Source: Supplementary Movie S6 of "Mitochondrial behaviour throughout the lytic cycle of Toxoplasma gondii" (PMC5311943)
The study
The authors use live fluorescence imaging and electron microscopy to describe the shape and position of the single mitochondrion of Toxoplasma gondii tachyzoites, inside and outside host cells, and ask which cell structures might control them.

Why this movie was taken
It is part of a test of the cytoskeleton's role. Two tachyzoites inside a host cell (cultures are grown in human foreskin fibroblasts) are filmed from the time daughter inner membrane complex (IMC) starts to form. Oryzalin, a drug that destabilises microtubules, was added at the start of imaging; its concentration in the movie is not stated. Green is the mitochondrial periphery marker TGME49_215430; magenta is the IMC, the flattened membrane sacs beneath the plasma membrane (probably marked by IMC3, as in related movies). The left panel appears to be the mitochondrial channel in greyscale; the right is the merge. The printed clock, apparently h:min:s, runs from 00:00:00 to 02:12:00, with frames probably about 4 min apart. Scale bar 2 µm.

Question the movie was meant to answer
How do the shape and position of the mitochondrion, and the IMC, behave over time in dividing parasites when microtubules are disrupted?

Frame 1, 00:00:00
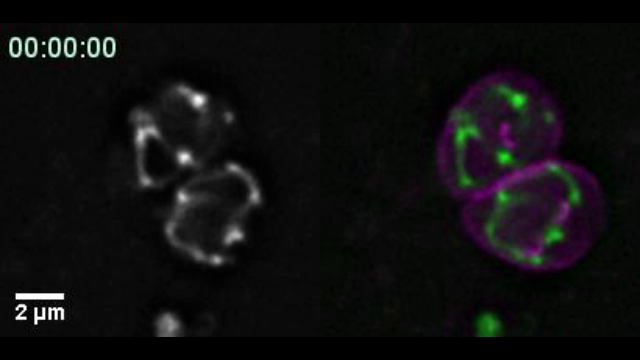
Two tachyzoites lie pressed together, probably sisters in one vacuole, each bounded by its maternal IMC. Inside each, TGME49_215430 outlines the single mitochondrion, which in intracellular parasites typically forms a lasso around the cell periphery. Tachyzoites divide by endodyogeny: two daughters are built inside the mother, each IMC cup extending from its apical end along newly polymerising subpellicular microtubules as the nucleus divides. In untreated parasites the mitochondrion branches but stays outside the daughters until late, entering as they emerge.

Oryzalin binds Toxoplasma α-tubulin and blocks polymerisation. Mature maternal subpellicular microtubules are known to resist it (PMC2758671), so the growing daughter scaffolds should be hit hardest. The test is whether IMC still assembles and takes shape without them, and whether the mitochondrion keeps its form and position. If the IMC marker is IMC3, it reports the alveolin filament network under the membrane sacs, and that protein is enriched in daughter buds (PMC5646244); membrane itself is inferred.

Budding has just begun. The upper parasite holds a short, curved daughter IMC piece near its centre, and the lower one has two short pieces close to its mitochondrion. The lower mitochondrion still makes a broad, nearly closed loop; the upper one appears as separate segments and bright knots, probably because one focal plane cuts a continuous tubule. With the drug only just added, this is essentially the starting state, although both mothers already look rather rounded.

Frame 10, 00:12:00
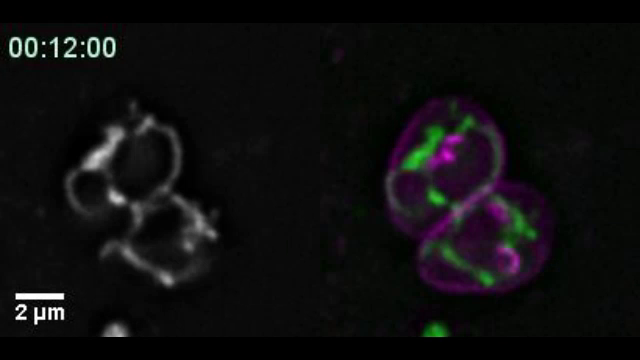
The daughter buds keep adding IMC during the first 12 minutes in oryzalin, so early IMC assembly has not stopped. In the lower parasite one of the two short pieces now curls into a small open ring about 1 µm across, which could be a normal bud cup cut across its axis, while the other remains a short patch. In the upper parasite the single curved piece has become a brighter, irregular, branched clump. This could be two neighbouring buds seen together, or sheets that are losing their shape because the microtubules beneath them cannot extend; one plane cannot separate these.

The mitochondrion remains extended and outside the buds. The upper one now traces two joined loops, the larger around a dark space that is probably the nucleus, supporting the earlier reading of a continuous tubule. The lower one shows short side projections near its buds, perhaps the branching that accompanies division. Its peripheral layout therefore survives early drug exposure, consistent with drug-resistant maternal structures holding it.

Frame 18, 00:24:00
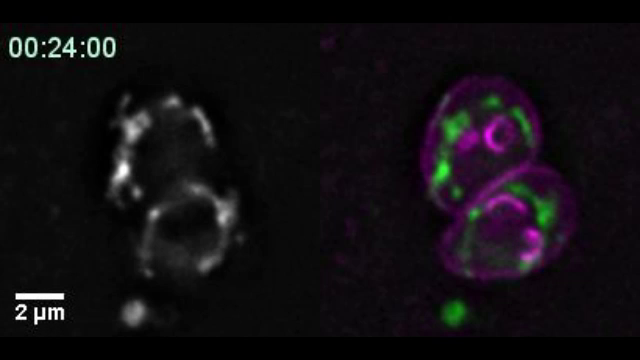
Both parasites keep extending daughter IMC in the drug, so IMC assembly continues at 24 minutes. In the upper one, the irregular clump has given way to a ring about 1 µm across and a separate patch beside it. This favours two neighbouring buds over one collapsing sheet. In the lower one, the short patch nearest its sister is now a shallow arc nearly 2 µm long, and the former ring has become an open hook. An arc could be a dome cut lengthwise, but a wide, open sheet is also what one might expect if IMC spreads without microtubules to draw it into a cone. The parasites have also shifted, so the plane through each bud may differ.

The mitochondrion still lies near the cell periphery, outside the buds. The lower one forms a rounder loop enclosing both IMC pieces; the upper one shows separate segments and thick knots on one side. Those gaps may be the plane missing the tubule, so fragmentation is unproven.

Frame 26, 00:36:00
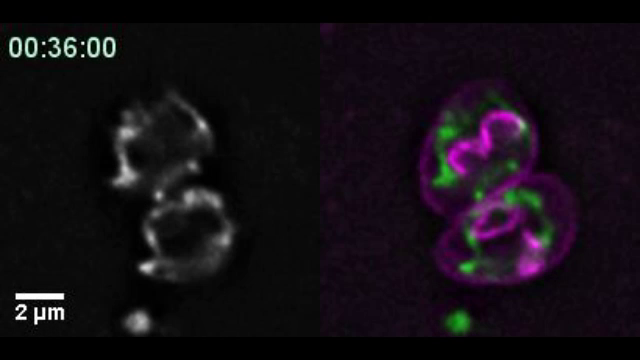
Daughter IMC keeps growing at 36 minutes in oryzalin, and it is spreading as broad curved sheets. In the upper parasite the small ring and neighbouring patch have become two arcs, each roughly 1.5 µm across, that meet at a cusp and open toward the same side. They are probably two daughter cups lying side by side, possibly over the nucleus, but the continuous outline also fits sheets that have merged. In the lower parasite the shallow arc is now a closed oval nearly 2 µm long, so the earlier open-sheet reading is weaker: a dome or cup cut at another angle explains both. Its partner is a wedge with a diffuse patch. Neither mother shows a clear pair of tapered cones, as expected if microtubules are not guiding elongation.

The mitochondrion still follows the periphery, outside the buds. The upper one now has segments along the sister-facing side that was empty before, favouring a missed focal plane over fragmentation. The lower loop stays nearly complete.

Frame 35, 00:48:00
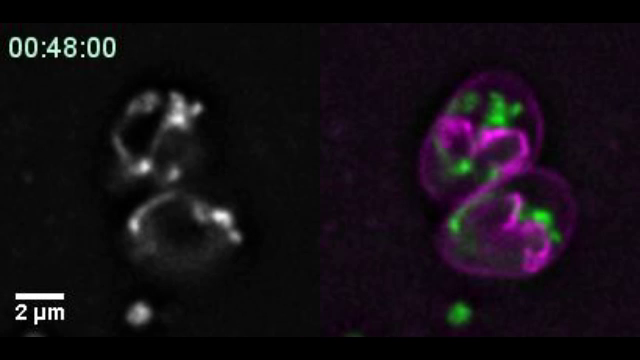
The upper parasite's two daughter buds now look separate, so the merged-sheet reading from 36 minutes is weaker. Where two arcs met at a cusp, there is now a compact cap about 1.5 µm across and, beside it, a larger oval about 2 µm long, almost closed. IMC is probably still being added, but the buds remain rounded and folded rather than tapering, as expected if daughter microtubules cannot impose a cone. In the lower parasite, the closed oval is no longer seen. A bent strip lies near the cell centre and a crumpled curl beside it, with diffuse IMC signal between. Sheets may be buckling, or the buds may have turned through the plane.

The upper mitochondrion has rearranged within the mother: its tubule loops around the smaller bud, passes between the two and gathers into knots above the larger one. It thus remains outside both. The lower tubule still follows the sister-facing periphery, but its far side is faint, perhaps out of focus.

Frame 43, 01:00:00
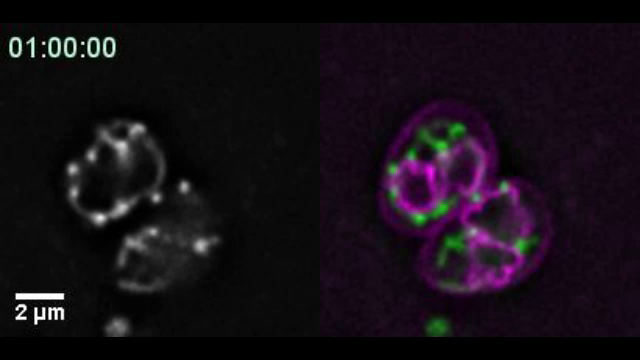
Both parasites now have two large daughter IMC profiles, so an hour of oryzalin has not stopped IMC assembly, though it seems to have denied the buds their normal elongation. In the study's untreated pair at this time, the daughters are smooth ovals lying side by side, one about 3.5 µm long and 2 µm wide. Here, in the upper parasite, the smaller cap has opened into a closed ring about 2 µm long beside a thinner-walled oval of similar length. In the lower one the strip and curl are replaced by a wide, jagged outline nearly 3 µm across, abutting the sister-facing side, and a triangular one about 2 µm across. This weakens my earlier collapse reading: those sheets were probably parts of expanding buds seen in another plane, since the parasites have shifted.

The upper mitochondrion is again extended, wrapping both buds as a thin, beaded tubule that lies mostly 0.1-0.4 µm outside the ring's IMC. The beads may be constrictions or branches seen end-on; faint links argue against complete fragmentation. The lower one shows branches and knots around its buds. Where marker and IMC overlap, close apposition is likelier than entry. Both maternal IMCs persist, and no daughter has emerged.

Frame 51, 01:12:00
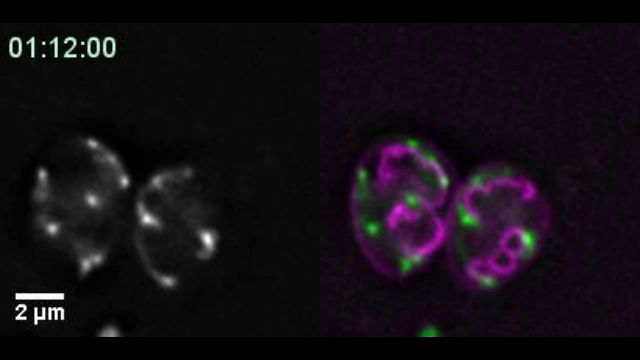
The daughter IMCs are still broad, but their margins now fold rather than extend into cones. The pair has turned, putting the former upper parasite to the left of its sister and changing the plane through every bud. In the left parasite, the two closed profiles now appear as open cups about 2-3 µm wide, both opening away from the sister, and one has a curled rim. In the right one, a wide scalloped sheet lies opposite a chain of two rings under 1 µm and a flattened loop, where the triangular outline probably lay. One pleated or rolled sheet cut across its folds would look like this, though extra small buds are possible. This revives the buckling idea I weakened at 60 minutes: IMC supply probably outlasts microtubule guidance.

The mitochondrion still skirts the buds, as peripheral segments and knots, with one spot between the left cups. A thin strand along the right parasite's sister-facing side argues against wholesale fragmentation. Both maternal IMCs remain, and no daughter has emerged.

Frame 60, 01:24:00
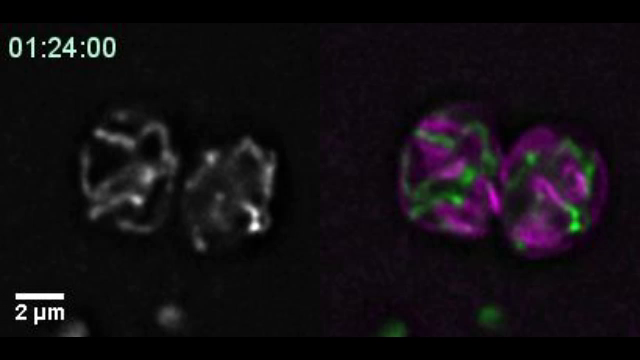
The mitochondrion is still an extended, branched tubule after 84 minutes in oryzalin. In the left parasite, the isolated spots of 72 minutes are replaced by long strands that run along the periphery, arch on the sister-facing side and cross between IMC patches. Those spots were therefore probably tubules cut across, not fragments. The right parasite has peripheral segments and a bright, forked knot at the end of an oblique IMC strip, perhaps a branch lying against a bud edge; entry into a daughter cannot be inferred.

Daughter IMC now appears mostly as broad, hazy patches with a few sharp strips, probably sheets seen face-on because the plane grazes the cortex. The right parasite's chain of rings is no longer seen, but an oblique strip and a nearly closed oval, about 1 by 1.5 µm, lie toward its outer side, so folds and small extra buds both remain possible. No tapered daughters are recognisable or emerging, and faint maternal outlines persist, so IMC remains abundant but poorly shaped.

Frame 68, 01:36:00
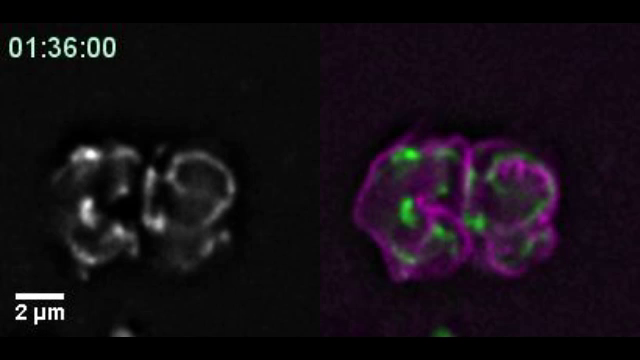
Misshapen daughters are probably beginning to emerge, because the mothers' rounded outlines are giving way to IMC-bound lobes. The left parasite has become angular, with an IMC fold curving inward to enclose a lower lobe. In the right one, a large pleated lobe about 2.5 µm across lies above a smaller one, 2-3 µm wide, with a notch between them. A fainter maternal rim still arches nearly 1 µm beyond the large lobe's upper face, whereas only one IMC layer is visible on its outer side. The study's untreated daughters emerge at about 75-90 minutes, so oryzalin seems to spoil daughter shape more than it delays this step. In other work too, oryzalin did not halt division but disordered the daughter cytoskeleton (PMC12421850).

The mitochondrion is probably part-way into the daughters. On the right, one strand runs between the maternal rim and the pleated IMC and a knot lies beside both lobes, still in maternal cytoplasm, but on the outer side the tubule lies up to 0.4 µm inside the IMC. Signal also lies within both lower lobes. Late mitochondrial entry therefore seems to proceed around abnormal scaffolds, although one plane cannot exclude trapping by folded sheets.

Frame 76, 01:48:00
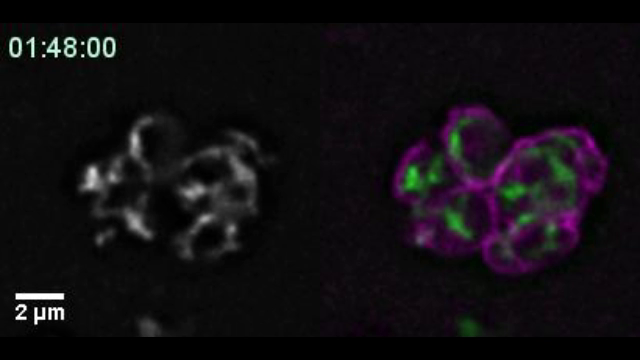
Misshapen daughters now bulge out as several IMC-bound lobes, and neither mother keeps a visible common IMC outline. The left parasite, angular before, shows three lobes: a rounded one about 3 µm long, a small outer one and a broader lower one, with a cleft between. The right one keeps a large lobe with a small bulge, above a lower lobe that carries a rounded knob about 1 µm across. Two daughters per mother would be expected, so the extra lobes and knobs are probably excess IMC folding around cytoplasm because microtubules cannot shape the daughters. The lobes may still connect outside this plane, so complete division is unproven.

Mitochondrial signal lies in all the main lobes, so the exclusion seen during budding has ended. The study's untreated daughters contain mitochondrion by 90-105 minutes, and this similar timing favours ordered late entry over chance trapping. In the rounded lobe a crescent lies 0.1-0.5 µm inside the IMC. In the large right lobe, branches cross the interior, but a thin one still follows the upper margin. Peripheral positioning is therefore partly kept in the misshapen daughters, and the tubules have not wholly fragmented.

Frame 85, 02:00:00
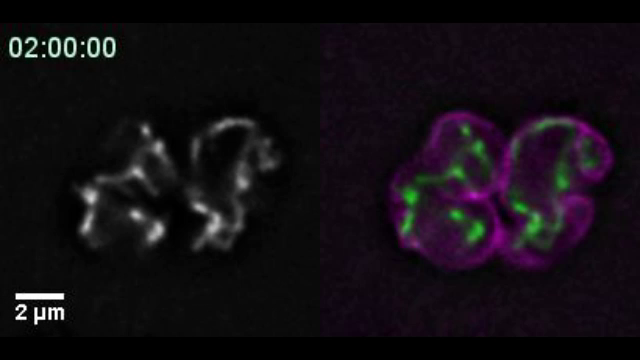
Both parasites stay lobed at two hours, but the lobes look joined, so this is probably incomplete partitioning of misshapen daughters. In the left parasite, the three lobes now read as two rounded ones, about 3-4 µm across. An IMC septum reaches inward from the sister-facing side but does not visibly cross to the outer edge, where a mitochondrial strand runs from the upper lobe to the periphery of the lower one. In the right parasite, a deep outer notch separates two curled bulges, yet no IMC wall divides the main upper and lower regions. Normal daughters also stay joined after emerging, but by a narrow cytoplasmic bridge (PMC4134349); these openings look much broader. IMC probably folds around shared cytoplasm without microtubules to close off two daughters, although a shifted plane could also hide partitions.

The right mitochondrion lines the upper margin, within about 0.3 µm of the IMC, then descends into a branched knot below, so a smooth peripheral stretch persists in this misshapen parasite. Its small loop enters the upper bulge, while the lower bulge has little signal, suggesting uneven mitochondrial distribution.

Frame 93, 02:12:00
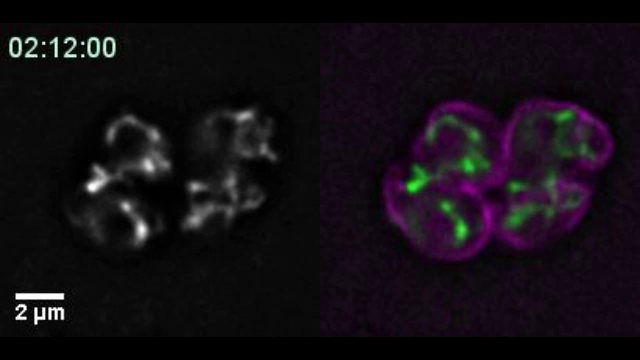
Neither parasite has resolved into two tapered daughters after 132 minutes in oryzalin, and each remains a set of rounded, IMC-bounded lobes. In the left parasite, the IMC edge of the lower lobe hooks at the outer cleft. A mitochondrial branch runs from the upper lobe to a bright fork there, consistent with an organelle still shared across an incomplete partition. In the right parasite, the outer notch has narrowed, and mitochondrial branches now reach the lower bulge, so the uneven distribution I suggested at 120 minutes was probably partly a focal-plane effect.

The left mitochondrion now arches beneath the upper lobe's IMC, while the right one has lost most of its smooth marginal strand and appears as two branched networks, faintly linked. Tubules can therefore still follow misshapen IMC, which fits a membrane tether; later work describes mitochondrial LMF1 binding IMC10. Surviving microtubules could also contribute, since this movie does not label them.

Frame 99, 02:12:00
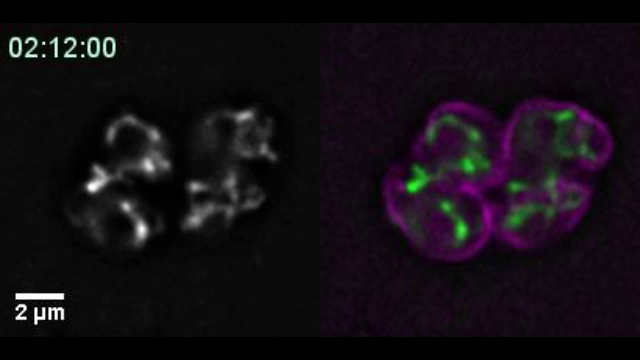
No biological time passes here: the clock stays at 02:12:00 and both parasites are unchanged, so this is the same final state held on screen. It cannot tell us whether the lobes have stopped changing or would later separate, fuse or die.

The endpoint therefore rests on the preceding two hours. IMC kept accumulating in oryzalin, but neither parasite produced two recognisable tapered daughters, which fits a need for new microtubules to shape and close the buds more than to supply IMC. The mitochondrion stayed largely tubular and branched, entered the misshapen daughters and still lined some of their IMC. This probably reflects IMC attachment that does not depend on newly assembled microtubules, although drug-resistant maternal microtubules could also help hold it. With two parasites, one optical plane and no untreated pair in this movie, those conclusions stay provisional.

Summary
Tachyzoites normally divide by building two daughters inside the mother, with new microtubules shaping each daughter's IMC. The mitochondrion stays outside until late. Oryzalin blocks tubulin polymerisation, while mature maternal microtubules are known to resist it (PMC2758671). Here, short daughter IMC pieces at 0 min grew into arcs and ovals about 1.5-2 µm across by 36 min, so IMC assembly continued. By 72 min the sheets were wide, scalloped or curled, and no tapered cones were recognisable. Between about 84 and 108 min, misshapen daughters apparently emerged as lobes and the maternal outlines disappeared, the right parasite still keeping part of its rim at 96 min. At 132 min each was a set of rounded, IMC-bounded lobes, probably incompletely partitioned. The mitochondrion lay outside the buds until roughly 84 min, was partly outside and partly inside at 96 min, and lay in all main lobes by 108 min. It remained largely tubular and branched, and still followed the IMC in places.

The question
The movie answers this partly. IMC kept assembling, but daughters were misshapen (36 and 72 min) and ended as lobes (108 and 132 min). The study's untreated pair, filmed every 15 min, made smooth, elongated daughters by 45-60 min that emerged at about 75-90 min; oryzalin therefore seems to spoil shape more than it delays emergence. The mitochondrion kept a peripheral, extended form through early budding. It then entered the misshapen daughters close to the normal time, and arcs still lined their IMC at 108 and 132 min. This fits positioning and entry that do not need newly made microtubules, probably through IMC attachment. It does not rule out microtubules, because drug-resistant maternal ones may persist and none are labelled. Oryzalin can also abolish the spindle (PMC12421850), and the nucleus is unlabelled here, so failed nuclear division could contribute to the lobing. The IMC label is probably the alveolin IMC3, so membrane is inferred. One optical plane, images 12 min apart and two parasites prevent firm claims about fragmentation or cause.

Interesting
First, the maternal IMC outline was lost although the daughters were malformed (present at 84 min, partial at 96, gone by 108). In untreated parasites, maternal IMC is recycled into daughters after they emerge (PMC4134349). Its turnover may follow a timer that does not check daughter shape. Confidence is moderate; photobleaching or photoconverting maternal IMC with and without drug, in three dimensions, would show whether misshapen daughters still receive it.

Second, the mitochondrion changed from outside to inside the daughters between about 84 and 108 min, close to the 75-105 min seen in the untreated pair. At 96 min one strand still lay between the maternal rim and a daughter's IMC. Entry may be triggered by late division even without normal daughters, though folding sheets could trap some tubules. Confidence is moderate; three-dimensional imaging with a daughter-specific IMC marker, or serial electron microscopy, could separate these.

Third, a mitochondrial branch ended in a bright fork at the left parasite's cleft at 132 min, possibly bridging its lobes. Mitochondrial fission may depend on completed partitioning. Confidence is low to moderate; photobleaching a matrix marker in one lobe would test continuity, and labelling DrpC, which gathers at the basal mitochondrial connection late in division (PMC6448817), would show whether it is recruited there.

